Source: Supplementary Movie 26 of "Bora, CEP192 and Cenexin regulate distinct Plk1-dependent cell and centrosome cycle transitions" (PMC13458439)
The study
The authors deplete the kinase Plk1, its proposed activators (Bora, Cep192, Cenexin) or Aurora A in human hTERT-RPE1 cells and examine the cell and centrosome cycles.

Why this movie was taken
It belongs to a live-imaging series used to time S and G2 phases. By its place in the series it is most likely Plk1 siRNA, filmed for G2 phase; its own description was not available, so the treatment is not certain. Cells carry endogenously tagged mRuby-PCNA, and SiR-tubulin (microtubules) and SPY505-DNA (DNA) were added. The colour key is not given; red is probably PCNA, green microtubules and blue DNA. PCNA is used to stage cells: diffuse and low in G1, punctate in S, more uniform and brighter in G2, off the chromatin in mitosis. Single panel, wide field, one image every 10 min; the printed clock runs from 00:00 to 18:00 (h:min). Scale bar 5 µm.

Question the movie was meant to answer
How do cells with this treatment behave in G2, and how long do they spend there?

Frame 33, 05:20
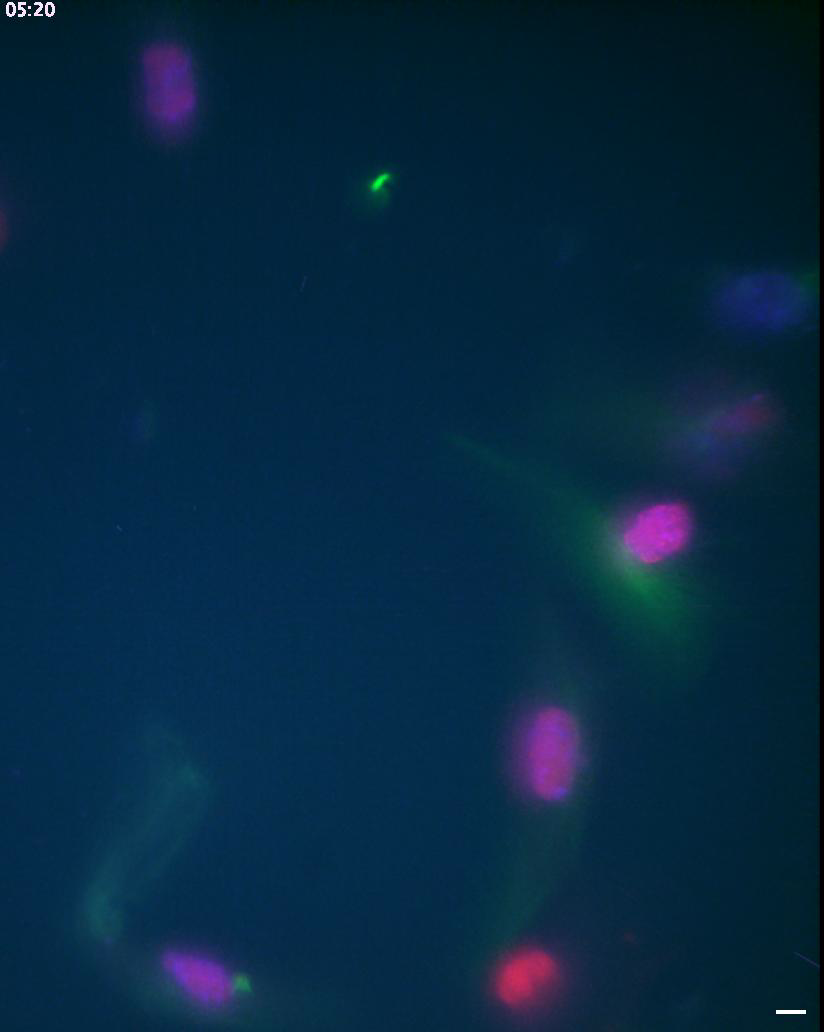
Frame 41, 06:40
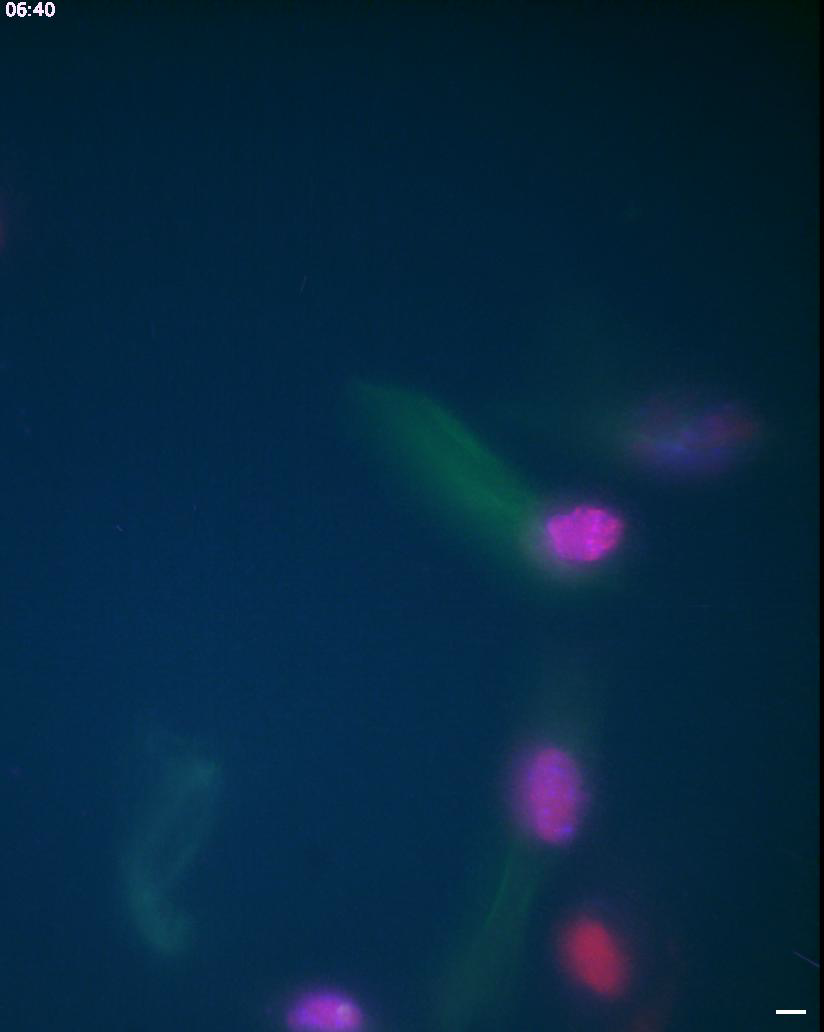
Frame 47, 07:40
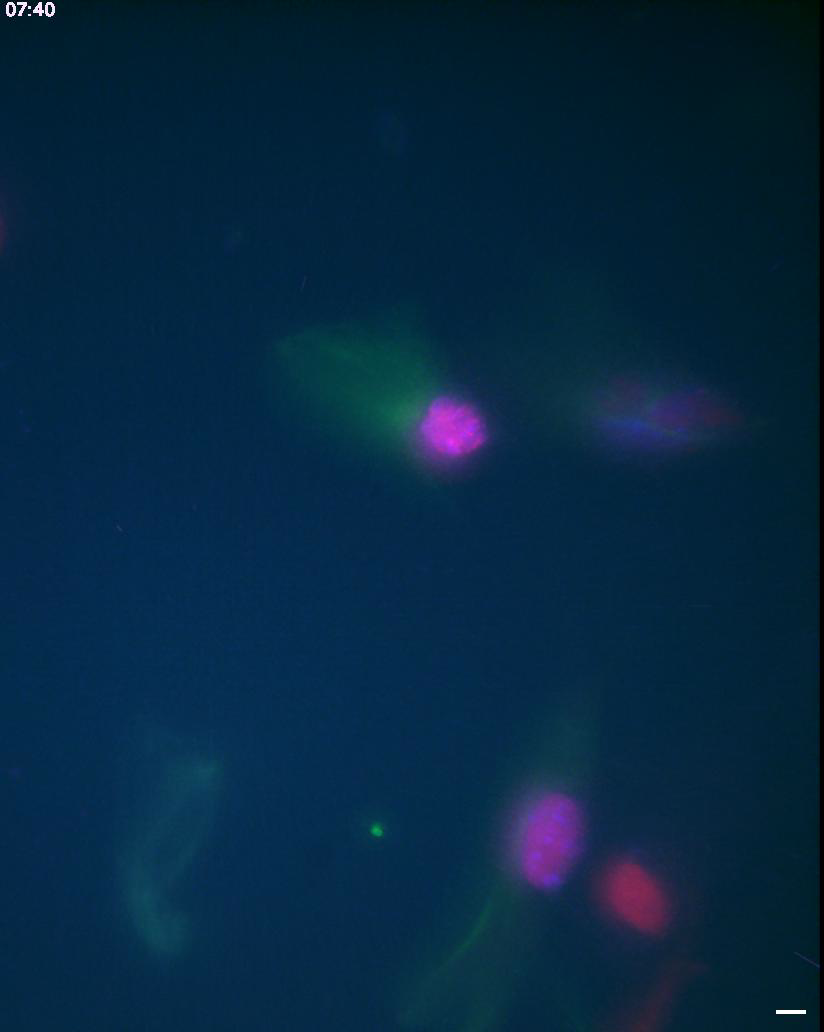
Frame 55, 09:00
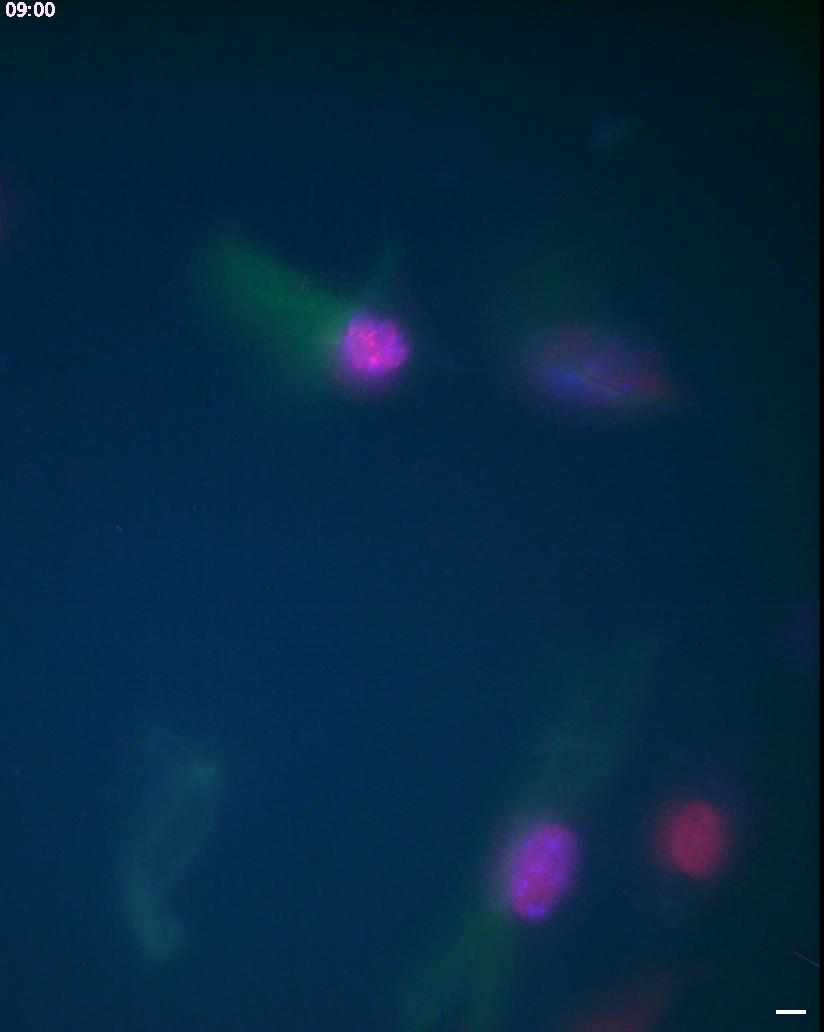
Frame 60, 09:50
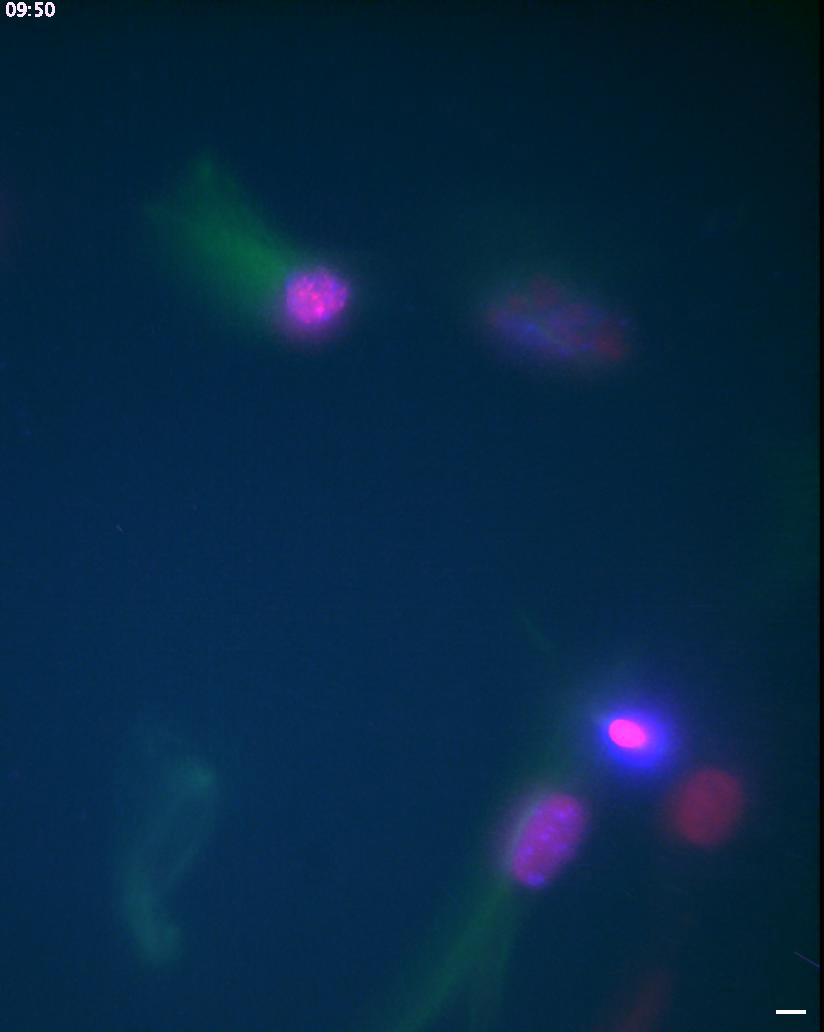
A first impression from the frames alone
The non-dividing cell gradually loses nuclear PCNA while its neighbour largely keeps it. Seen: the first cell's PCNA dims while its nucleus becomes rounder. My earlier notes estimated a fall of about 40% from 04:00 to about 13:10, against about 10% in the central-lower cell. Bleaching shared across the field cannot easily explain this difference. Known: falling PCNA is an early mark of cycle exit in RPE1 [PMC5464964]. Inference: some cells scored as having a long G2 may have passed into quiescence or senescence from G2, so 'G2 duration' would mix two fates.

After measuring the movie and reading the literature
PCNA dimming is real; the contrast is doubtful
One Plk1-depleted cell in G2 does lose about 40% of its PCNA signal, but its one comparison neighbour probably also loses a good part, hidden by DNA-dye light that seems to leak into the PCNA channel, and nothing in the movie shows that the dimming cell has left the cycle.

The claim is that one Plk1-depleted G2 cell loses nuclear PCNA while its neighbour keeps it, so some long G2 cells may have left the cycle. It rests on one pair of cells. The tests that would decide it (p21, cyclin B1 or Rb in the same cell; a single-stain control for dye leak) cannot be run on this movie.

The dimming itself is real in that one cell (R). Its nuclear mean falls threefold, partly because the nucleus flattens: area grows from 1,987 to 3,519 pixels while the integrated signal barely changes in the first four hours. From 04:00 to 13:10 the integrated signal falls to 0.55, or 0.58 flat-fielded. At almost the same place an S-phase neighbour is twice as bright, so position is not the whole cause. The fall stops near 13:00-14:00.

The contrast with the neighbour (C) is weak. Uncorrected, C is still at 0.88-0.90 at 11:50. But C's DNA dye rises nearly threefold while R takes up almost none. PCNA-poor nuclei (two tracks) show red at 0.31-0.38 of blue, red across all frames has a floor near 0.28 of blue, and red texture copies blue in those nuclei. Dye light in the PCNA channel is the simplest reading. Removing 25-33% of blue takes C to 0.68-0.75 beside R's 0.57-0.67. The flat-fielded gap nearly closes; raw sums keep 11-16 points and nuclear means 13-18, and a smaller leak would keep more. So the leak is likely, not proven.

Dimming is not shown to predict fate. One siBora cell drops to 0.43 and is the authors' example of ending G2 at 16:50, though I cannot exclude death there. One siControl cell falls to 0.82 and then forms a spindle. Yet decline is not general either: 4 of 7 tracked cells clearly fall, one is confounded by position, and two (L and X) do not fall in G2. Cells therefore differ, for reasons untested here.

Movie 26 is siPlk1 in G2, and R is the Fig. 3D example, its dimming visible but unremarked in the passages I searched; Fig. 3E plots duration only. The nearest known work shows mRuby-PCNA declining over 48 hours of starvation, with Rb loss. What is left as new is one faster fall of unknown cause.

I conclude: dimming confirmed in one cell, selective contrast probably mostly dye leak, cycle exit unsupported. PCNA intensity in this movie should not be compared between cells with different dye uptake.

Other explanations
(a) R leaves the cycle from G2: about 12%. For: mRuby-PCNA loss marks exit in RPE1 (PMC5464964); G2 exit exists in RPE cells; R does not divide by 18:00; 2 neighbours (L, X) do not fall in G2. Against: no p21, cyclin B1 or Rb reading; published loss takes 48 h of starvation; 1 siBora cell dims more yet is the authors' example of ending G2; R stops dimming at about 14:00; C also does not divide in view. 
(b) Ordinary PCNA turnover after S phase differing between cells, without a leak: about 15%. For: siControl and siBora cells fall. Against: L and X do not. 
(c) Bleaching alone: about 5%. L and X speak against it, though X may still be making PCNA. 
(d) Illumination, focus and flattening as main cause: about 8%. For: background falls 20-30% along R's path, edge sharpness falls 0.10 to 0.075, the flat-fielded signal recovers at the end. Against: the twofold difference from X at one place.

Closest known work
Nearest, opened: PMC5464964. Same endogenous mRuby-PCNA in RPE1; it declines gradually over 48 h of serum starvation, with Rb phosphorylation loss, and after contact inhibition; in cycling cells it rises to a plateau. Different: exit there was induced and verified, and not from Plk1-depleted G2. Left as new: only a faster fall (about 40% in 9 h) in one Plk1-depleted G2 cell, cause unknown. 
PMC5418196 (opened in part): RPE cells exit from G2 after DNA damage with cyclin B1 degradation, unaffected by Plk1 inhibitor. Same fate as proposed; no PCNA passage about this. 
PMC6156224 (abstract only): p21-driven withdrawal from G2. 
PMC11311332 (title and opening only): replication-protein levels through the cycle; could contain normal G2 kinetics, not checked.

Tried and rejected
Saturation and repeated frames: excluded. Flat-fields from green and blue backgrounds disagree at the edges, so R's late rebound is not claimed. R f93-105 overlaps another nucleus; C after f79 is out of field. Cyclin A2 track jumped to a bright neighbour. siBora end: compact bright nucleus with little dye; I cannot tell mitosis from death and rely on Fig. 3D. My own earlier generalisation that PCNA falls in most G2 cells is withdrawn: L and X do not fall.

